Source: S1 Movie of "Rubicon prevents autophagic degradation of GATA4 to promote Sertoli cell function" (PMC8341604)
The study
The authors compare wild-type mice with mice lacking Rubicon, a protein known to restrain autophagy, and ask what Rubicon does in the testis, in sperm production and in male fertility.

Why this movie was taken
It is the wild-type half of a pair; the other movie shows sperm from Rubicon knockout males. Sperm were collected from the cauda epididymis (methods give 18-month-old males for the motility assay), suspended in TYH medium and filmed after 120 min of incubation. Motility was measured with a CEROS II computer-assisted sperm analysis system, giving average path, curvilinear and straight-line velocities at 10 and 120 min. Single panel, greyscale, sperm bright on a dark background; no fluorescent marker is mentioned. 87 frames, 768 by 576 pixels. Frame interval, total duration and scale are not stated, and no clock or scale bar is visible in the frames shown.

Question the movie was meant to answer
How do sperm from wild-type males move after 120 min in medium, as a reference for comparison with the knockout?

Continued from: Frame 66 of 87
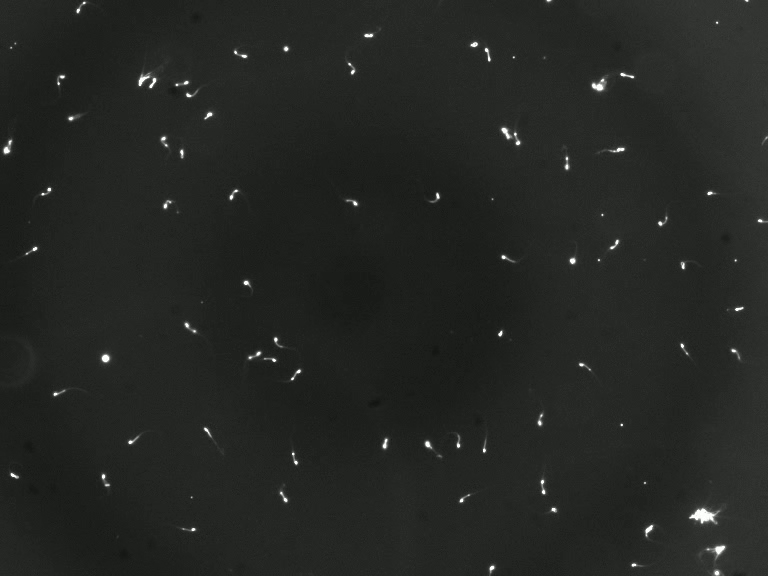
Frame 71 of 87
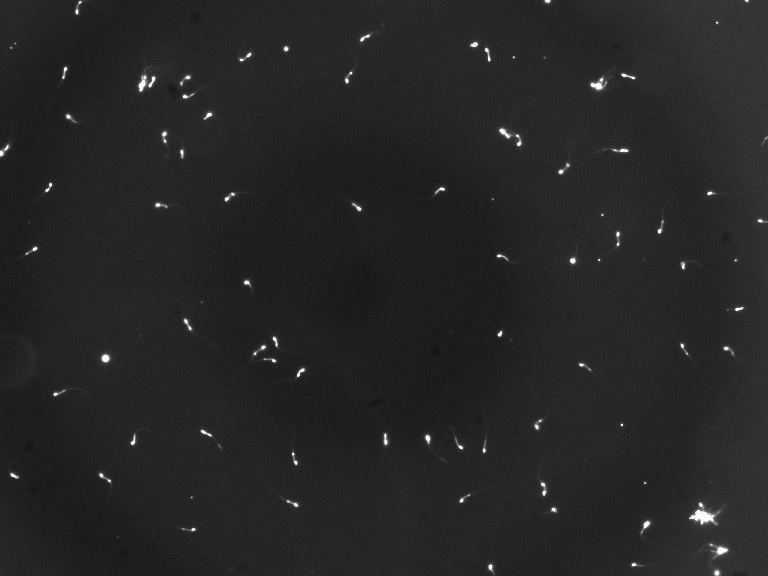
The sperm repeat frames 25 to 28, with one moment, frame 70, that was skipped before. Several bends open into head-first movement. The cell nearest the upper-left edge starts hooked, straightens within two frames and stays extended as its head moves slightly forward. A lower-left sperm turns from steep toward level over the whole interval, while its head gains a fraction of its visible length. Thrust and turning therefore occur together, as expected from dynein-driven bends biased to one side.

The sperm left of centre starts folded, opens for two frames, folds and then reopens over the next two, about four frames from fold to fold, with the extra moment in frame 70 catching it part-way. The sperm above the loose group, which had been advancing steadily, bends, straightens and steepens with little progress. This weakens my suggestion of two distinct swimming styles; one cell may shift between them.

The upper-right close pair lines up end to end, then bends apart at the junction but stays together. This favours adhesion, though chance contact remains possible. Several straight and curved sperm hold still, as they did in the first showing of these frames.

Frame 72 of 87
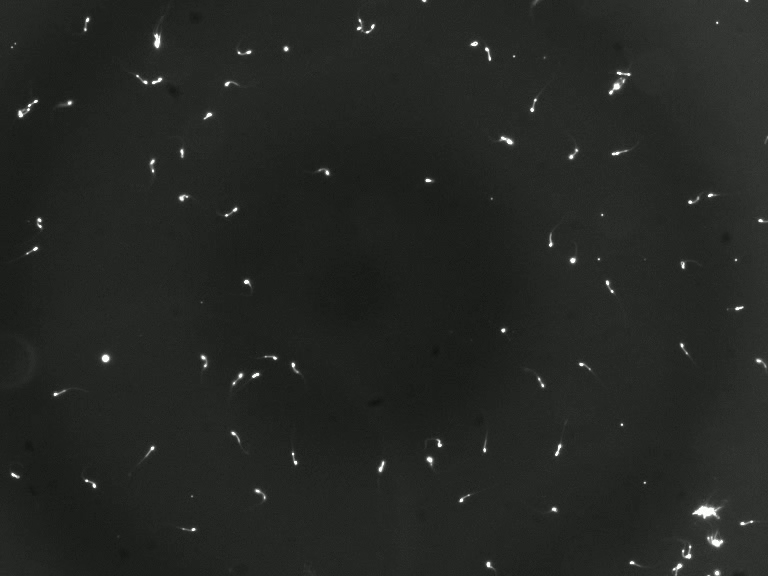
The motile sperm jump to other places in a single step while the immotile ones stay put, and their new arrangement is the one already seen in frame 30, down to the bend of each flagellum. The sequence has restarted, so this is neither a burst of dynein-driven swimming nor a pause in recording, and nothing about travel or endurance can be read from it. The still sperm and the round body match as well, as they must when the same moment is shown again; their stillness across the jump is therefore no extra test of immotility.

The upper-left cluster has not gone. It is back at its starting site higher up, with its tails trailing. In the upper right, the sperm that later swims to its bright neighbour is again some distance away, so the pair has not separated and the case for adhesion is unchanged. The large lower-right aggregate persists.

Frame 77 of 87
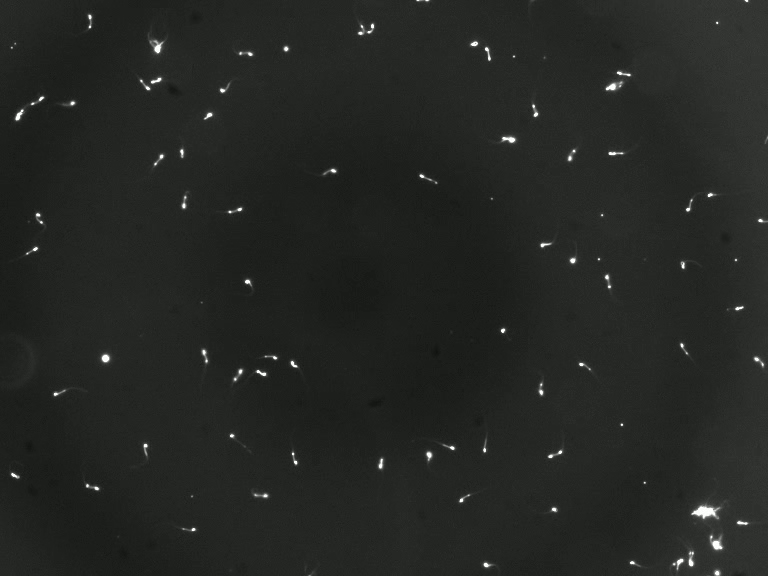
The motile sperm repeat frames 30 to 35, with one moment, frame 73, that was skipped before. They beat with small forward steps. In the upper left, one sperm unfolds, swings from steep to nearly level over three frames, then tips partly back. Its lower neighbour goes from upright to level, folds and is upright again after four frames, with its head almost in place. These are reversals around a slower turn, as expected if dynein-driven sliding is stronger on one side; rapid beats may still be missed.

Other cells convert a bend into thrust. A sperm below the centre opens from a deep arch and stays straight while its head advances by much of its visible head-and-midpiece length. Near the centre, a compact sperm extends into a rod and holds that shape for three frames.

The tailed cluster near the top splays its tails in the last frames, so some attached cells are beating. The round body and several curved or straight sperm stay unchanged, the latter probably immotile.

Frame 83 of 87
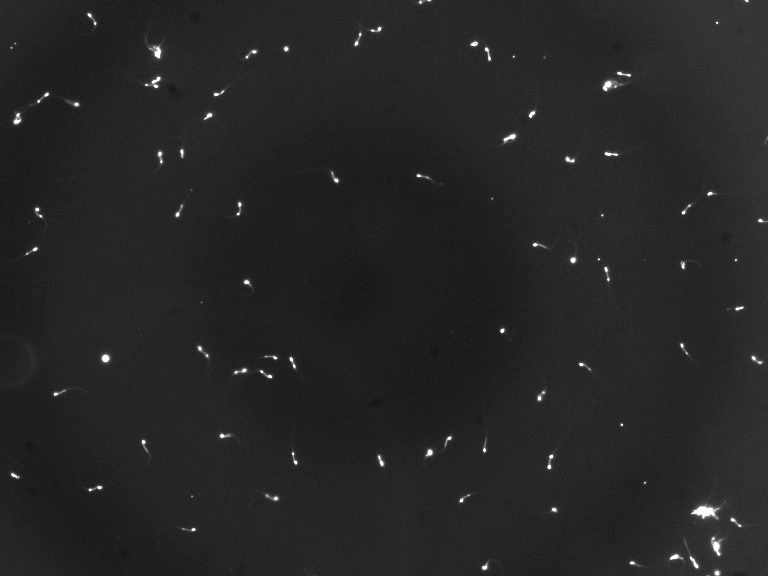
The motile sperm repeat frames 36 to 41, and this second look shows that slow turns run in opposite directions in different cells. The sperm left of the midline above the centre starts level and swings its head progressively downward until steep, while one further left goes from level to upright within about three frames and stays steep. Opposite turns make bulk flow or a single surface effect a weaker explanation. In other work, mouse sperm that do not roll keep one side of the flat head up and circle clockwise or anticlockwise according to which side it is, because the beat is asymmetric (PMC4354980). The same may apply here, but the sidedness of these heads cannot be seen.

Thrust is clear in other cells: a sperm right of centre opens from a hook to nearly straight while its head moves forward in small steps. At the upper left, another stays folded for three frames, then extends with its head further ahead.

Below the tailed cluster, one sperm lies against its neighbour from the first frame and stays there, bending; contact is clear, adhesion is not. In the earlier showing, the same sperm moved on past that neighbour by about frames 10 to 19, so the contact was probably transient. Several curved or straight sperm and the round body remain unchanged.

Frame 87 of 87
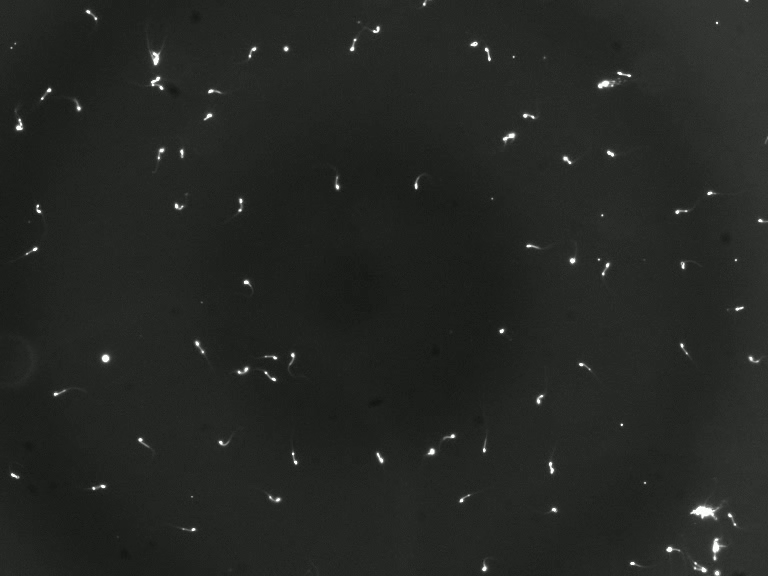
The motile sperm are still bending in the last frame, but these are again moments shown before, from frames 42, 43 and 45, apart from one skipped moment in frame 84. The movie therefore shows active axonemal sliding, and the ATP supply it needs, at 120 min, and says nothing about how long either lasts. The sperm left of centre goes from straight to hooked, straightens for one frame and hooks again, while its upper neighbour holds a hook for three frames before extending with its midpiece tilted the other way. Of the two sperm above the centre, the left one turns to upright; the right one lifts its tail, rocks back to level, then swings steep in one frame. That last swing is exaggerated because the step to frame 87 skips a moment. Reversing bends with one dominant side would explain these movements.

The tailed cluster draws its splayed tails into a narrow upright V, and the pair below it stays in contact. The same straight or curved sperm remain still, probably immotile.

For the knockout comparison, this wild-type sample provides a mixed population, with deep bends, much yaw and net head-first progress in many cells. Hyperactivation is plausible but unproven, and speeds cannot be calculated without timing and scale.

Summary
In these mature cauda sperm, axonemal dyneins, powered by ATP, bend each flagellum independently. Many cells fold at the midpiece, reopen and yaw, with no shared heading, and the clearest bend cycles last about four frames. The beat also gives thrust: over one pass the median motile cell moves about one and a half visible head-and-midpiece lengths, and the farthest about three. About a dozen of 38 tracked motile cells or groups instead turn by more than 100°, in either direction, and a few spin almost in place. Roughly a third of the sperm keep their shape and place and are probably immotile or stuck. They also rule out bulk flow.

The 87 frames are a loop of about 45 distinct moments, starting partway through. Frame 43 repeats frame 1, frame 72 repeats frame 30, and the jumps at frames 30 and 72 are restarts. Repeated beats are not evidence of endurance, and nothing can be said about travel across the jumps. A few moments are skipped in each pass, so some apparent quick changes span two steps.

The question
The movie answers this partly. After 120 min, many wild-type sperm still beat actively, with deep midpiece folds, rocking and slow reorientation around net head-first progress. Frames 30–71, almost one complete pass, show this best; frames 46 and 66 separate cells that moved, typically by about one head-and-midpiece length, from those that did not. Net displacement is about half the length of the path traced by the head and midpiece, so curvilinear velocity should exceed straight-line velocity. Deep bends with yaw fit hyperactivation but do not prove it: in other work mouse sperm had a similar ratio of progress to path before and after hyperactivation, while their beat slowed from about 9 to about 4 per second at room temperature (PMC4354980). Without timing and scale, velocities and beat frequency cannot be calculated here.

In the companion knockout movie, also a loop, tracked motile sperm cover less than half the net distance and about 60% of the path per frame, with more tight arcs and a similar share of still cells. This suggests weaker swimming without Rubicon if both movies share frame rate and magnification, but it is one field each. With no 10-min movie, change over incubation cannot be judged.

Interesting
1. Many sperm keep a second bright spot behind the head while bending and straightening, and still cells have it too. Its place, about a fifth of the way along the visible cell, fits the end of the midpiece. It may be a retained cytoplasmic droplet, which in other work accompanied a faulty annulus and sharp bending at this junction (PMC5095606), or just a strongly scattering midpiece end. Confidence is high for a real structure, low for its identity. Phase contrast, droplet staining and electron microscopy would test it.

2. Some cells turn slowly beneath the beat, in opposite directions (frames 30–46), and one above the centre traces most of a circle. In other work, mouse sperm that do not roll circle in a direction set by which side of the head faces up (PMC4354980). Confidence is high for the turning, moderate for this cause. High-speed imaging that resolves head orientation, with and without CatSper inhibition or external calcium, would separate axonemal bias from surface effects.

3. The upper-left cluster travels with its joined heads in front and tails trailing, about as far as the better single swimmers, while still cells nearby do not move. In other work a trio of joined mouse sperm progressed faster than singles (PMC4354980). Confidence is high that attached cells propel the cluster; whether joining helps them is open. Contacts vary: one sperm touches a neighbour below the cluster and swims on, while another pushes into the large lower-right aggregate (frames 8–16). Tracking groups of known size, then releasing the adhesion, would test this.

